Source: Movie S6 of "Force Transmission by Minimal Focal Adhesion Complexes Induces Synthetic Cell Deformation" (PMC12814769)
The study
The authors build a cell-free system from purified parts. Giant unilamellar vesicles (GUVs) containing PIP2 and carrying integrin β1 tails are incubated on the outside with kindlin-2, talin-1, paxillin, FAK, zyxin and VASP, then with actin under polymerizing conditions, to test what these focal adhesion-like complexes can do.

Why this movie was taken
It belongs to the experiments in which nonmuscle myosin IIa, with ATP, is added after actin has polymerized on the GUVs. Doses of 0.05 and 0.5 µM were used; which one applies here is not stated. Four panels show the same field, part of a vesicle: greyscale (probably labelled integrin β1 tails, as in the paper's figures), magenta (paxillin, marking the protein complexes), yellow (actin), and a merge that appears to combine magenta and yellow. The related figure uses fluorescence z-projections. Six frames, with a printed clock from 0 to 15 min, so about 3 min apart if evenly spaced. Scale bar 5 µm.

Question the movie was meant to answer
After myosin is added, what happens over time, if anything, to the actin, the protein complexes and the vesicle outline?

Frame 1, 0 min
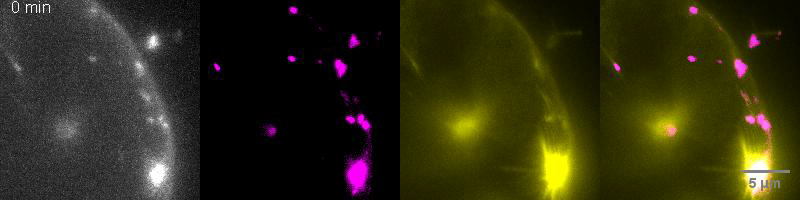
This vesicle carries a stripped-down adhesion machine on its outer surface. In cells, talin and kindlin bind integrin β tails and PIP2, paxillin and FAK join them, and talin, VASP and zyxin link the assembly to actin; VASP also promotes filament elongation and bundling. Myosin IIa filaments can use ATP to slide actin filaments past one another, so the test is whether contraction gathers actin, drags or merges the complexes, or deforms the membrane, which has no cell cortex or matrix behind it.

At clock 0 the complexes are already assembled and actin is already polymerized. Paxillin forms discrete clusters along the membrane, many matching bright spots in the probable integrin channel, as expected if scaffold proteins and receptor tails co-condense. Actin is very uneven: a thin layer follows the membrane, while the largest paxillin cluster, seen almost edge-on, holds a dense mass from which bundles splay along the vesicle edge, suggesting that this cluster nucleates or captures filaments. A blurred actin focus with paxillin, inside the outline, is probably on the vesicle's upper or lower surface. One cluster sits just off the membrane near a faint filament bundle.

The outer edge is smoothly curved here, but the surface is not wholly smooth: a short streak of integrin, paxillin and actin toward the vesicle's middle is part of a membrane fold that a wider movie of the same vesicle shows in full. Some crumpling has therefore already occurred. Myosin is unlabelled, so one frame cannot show whether contraction caused it or built the dense mass.

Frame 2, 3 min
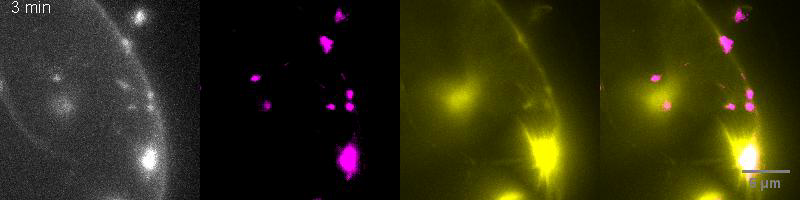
The largest actin–paxillin assembly now looks less like a brush of bundles along the vesicle edge and more like an aster, with spikes reaching farther inward across the surface. Its core stays on the biggest paxillin cluster. The actin mass has not shrunk, and its longest spikes still reach about 4 µm from the core, so there is no sign of compaction. The complex is coming into view more face-on as this side of the vesicle turns, which could account for much of the new shape; filament sliding by myosin IIa or continued bundling could add to it.

Clusters and actin along this side moved up the vesicle by about 2–3 µm, and an actin patch came into view at the lower border. Loose material outside the vesicle and complexes on its far side stayed in place in the wider view, so this is rotation or sliding of the surface, not drift of the whole field. Separations changed too: the large cluster lies roughly 1 µm farther from the big membrane cluster above it, so those two are not being pulled together.

The outer edge beside the complexes stays smoothly curved, but a curved line of membrane is now clear toward the vesicle's middle. It is the end of a longer fold on the same vesicle, so the surface is already buckling away from the largest complex.

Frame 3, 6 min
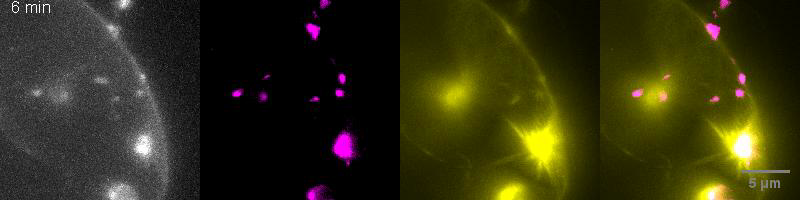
The largest complex now sits at the hub of an actin aster: its core stays on the big paxillin cluster, while bundles reach about 3 µm inward across the vesicle surface, farther than before. The whole mass has become rounder without its longest spikes lengthening, as expected if the complex has turned farther from the rim toward us. Polarity sorting and bundling, known from myosin acting on crosslinked actin elsewhere, may contribute, but the change in viewing angle means the shape alone does not show it.

The rim clusters moved about 1.5–2 µm along the membrane together, whereas the inner actin focus moved less, about 0.5–1 µm, which favors rotation or sliding of the surface. The patch at the lower border now shows paxillin and probable integrin signal, so it is a second actin-rich complex carried further into view. Small clusters farther from the rim also came inward, and several now lie in a loose band on either side of the inner focus, past which a very faint line of integrin signal runs.

The large complex keeps its distance from the upper membrane cluster and the nearby pair, so their earlier separation has not continued, and no merger is visible. The outer membrane remains smoothly curved here, but the fold toward the vesicle's middle persists: the surface is buckling before this stretch of outline changes.

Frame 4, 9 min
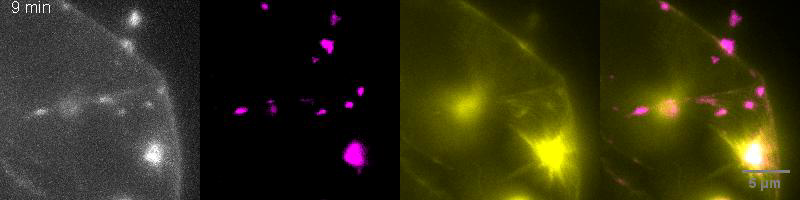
The vesicle now creases in this region. Its upper membrane has flattened and meets the side at a distinct corner, where before it curved smoothly. From that corner a nearly straight line of integrin signal crosses the surface to the inner actin focus, with thin actin strands along part of it and paxillin clusters on or near it. The wider view shows that it is a fold in this one vesicle, heading toward other folds that cross its surface. A flat membrane, a corner and an actin-lined crease between complexes are what tension in actin anchored to the membrane would produce.

Myosin is the likely source of that tension: another vesicle in the study given myosin folds in a similar way, whereas one imaged for 20 min while actin grew, before any myosin, stays round. Those are different vesicles and myosin is unlabelled, so osmotic deflation after the addition is not excluded.

Much of the shared sideways shift comes from the viewing window moving by about 1.2 µm, which also helps carry the lower complex out of view. Within the vesicle, the upper membrane came inward by roughly 1.4 µm and the large complex moved about half as far, so their gap narrowed by 0.8 µm, partly reversing the earlier separation. The two small rim clusters separated by about 0.3 µm, and no pair merged. The aster keeps its paxillin core and spikes, so reshaping has not visibly detached its actin.

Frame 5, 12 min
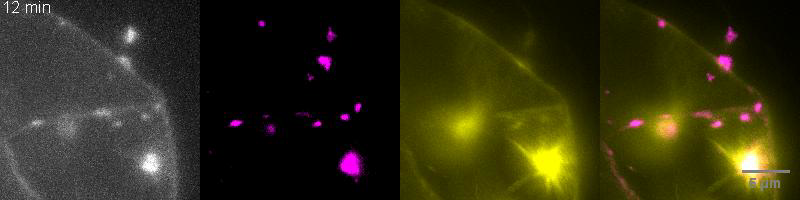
The fold is tightening and gathering actin. Along its outer half, from the corner inward, the narrow ridge of actin stands about a third higher above its surroundings than 3 min ago, while actin on the neighbouring smooth membrane is little changed. Filaments are therefore probably being drawn together into a bundle along the crease, although folding also stacks actin-coated membrane and could brighten the line by itself.

The surface is also shortening around the aster. Complexes on the upper membrane moved about 1.8 µm toward it and the large complex only about 1.1 µm the same way, so the gap between them shrank by a further 0.8 µm, and the inner actin focus came roughly 0.6 µm closer. Contraction through actin anchored at the complexes fits; tilt or osmotic shrinkage could also shorten projected distances.

Paxillin clusters are still strung along the fold and have come closer to a single row. The inner focus is slipping off the line, so it is probably on a different level of the vesicle and not an anchor for the crease. At its inner end the fold now approaches the membrane line at the lower left, which carries paxillin. In the wider view that line is another fold of the same vesicle, so creases are joining into a network. The aster keeps its core and inward spikes, and the clusters have converged without visibly merging, so any pulling has not ruptured the actin–complex–membrane link.

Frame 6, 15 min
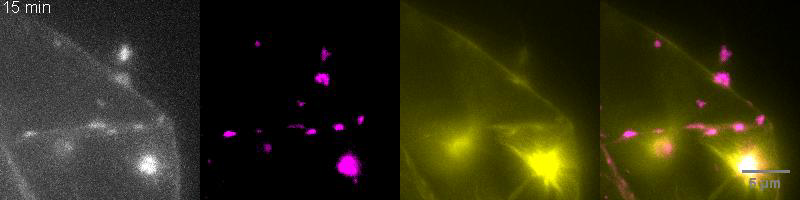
The fold gathers more actin and the upper membrane closes on the aster. The ridge of actin along the fold is now about 1.6 times as strong as at 12 min, and forms a continuous bright strand between the corner and the neighbourhood of the inner focus; actin on the smooth upper membrane has not brightened with it. Bundling along a crease under tension would explain this, with some contribution from closer packing of actin-coated membrane.

The large complex barely moved while the upper membrane clusters came about 2 µm toward it, so this is not drift of the whole vesicle. Their gap shrank by roughly 1.6 µm, twice as much as in the previous interval. The fold itself swung about 1 µm closer to the aster: paxillin clusters near the corner approached by 0.8–1 µm, while those farther along it hardly changed their distance. The clusters now sit in their tightest row, within about 0.3 µm of a straight line, as a crease pulled taut would hold them.

The pull is not simply gathering everything. The inner focus moved a further 0.8 µm or so off the line, and two clusters near the corner spread apart by a similar distance, again without visible mergers. The corner remains angular, with the membrane beside the aster bowing outward. The aster keeps its paxillin core and long spikes: actin, complexes and membrane have rearranged together without visible rupture. Myosin contraction is the likely cause, though tilt or deflation may add to the shortening.

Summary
Scaffold proteins assemble with integrin tails on the vesicle membrane and hold actin, so force in the actin can reach the membrane. At 0 min, paxillin-marked complexes dot a smoothly curved stretch of outline, and the largest holds actin bundles splayed along the edge; part of a membrane fold already lies toward the vesicle's middle. By 3–6 min that actin looks like an aster with its core on the complex. Its longest spikes stay near 4 µm and the mass does not shrink, so much of this change is probably the complex turning to face us.

At 9 min the upper membrane is flattened and meets the side at a corner, from which an integrin-marked fold crosses the vesicle with paxillin clusters and thin actin along it. The ridge of actin along this fold roughly doubles by 15 min, while actin on the smooth membrane stays steady. From 3 to 15 min, the distance between the largest complex and the main upper membrane complex falls from about 12.7 to 9.8 µm, mostly after 9 min; it was about 11.6 µm at the start. The aster stays attached to its complex.

A wider movie of the same vesicle shows folds across its whole surface joining into a network. Its projected area falls by roughly a fifth over 15 min, its short axis shrinking from about 44 to 35 µm while its long axis changes little.

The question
Largely. After myosin is added the vesicle crumples: the outline goes from curved to angular, folds form and sharpen, and actin thickens along the fold. The complexes persist, keep their actin, line up along the fold and change spacing, but no merger is evident. This sequence fits contraction transmitted to the membrane through anchored complexes.

Myosin is the likely cause, because another vesicle in the study folds in a similar way after myosin, whereas one imaged for 20 min during actin growth, before myosin, stays round and keeps its projected area within about 3%. Proof is lacking: myosin is unlabelled, the comparison is between different vesicles, and neither ATP nor osmotic change was tested here. Rotation and tilt also contribute to some of the movements, including the apparent formation of the aster.

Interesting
1. Paxillin clusters line up as the fold sharpens: five along it scatter by about 0.7 µm around a straight line at 9 min and 0.3 µm at 15 min. The fold may run along actin linking these complexes. Confidence is high that it is a fold of this vesicle, moderate for the alignment, and low that tension caused it. Cutting the actin strand by laser and watching for recoil would test this.

2. A paxillin- and integrin-positive body outside the vesicle stays 2.6–3.3 µm from the same membrane complex throughout and follows it, while a distant loose speck in the wider view stays put, suggesting a tether, perhaps through the faint actin beside it. Confidence is moderate to high that they move together and low for the nature of the tether. Severing or depolymerizing the actin should release it.

3. Complexes draw closer without visible fusion, and the aster stays centred on the largest one. They may be gel-like or firmly anchored. Confidence is low, given 3 min gaps. Photobleaching paxillin, with faster imaging and blebbistatin, would test exchange and dependence on contraction.

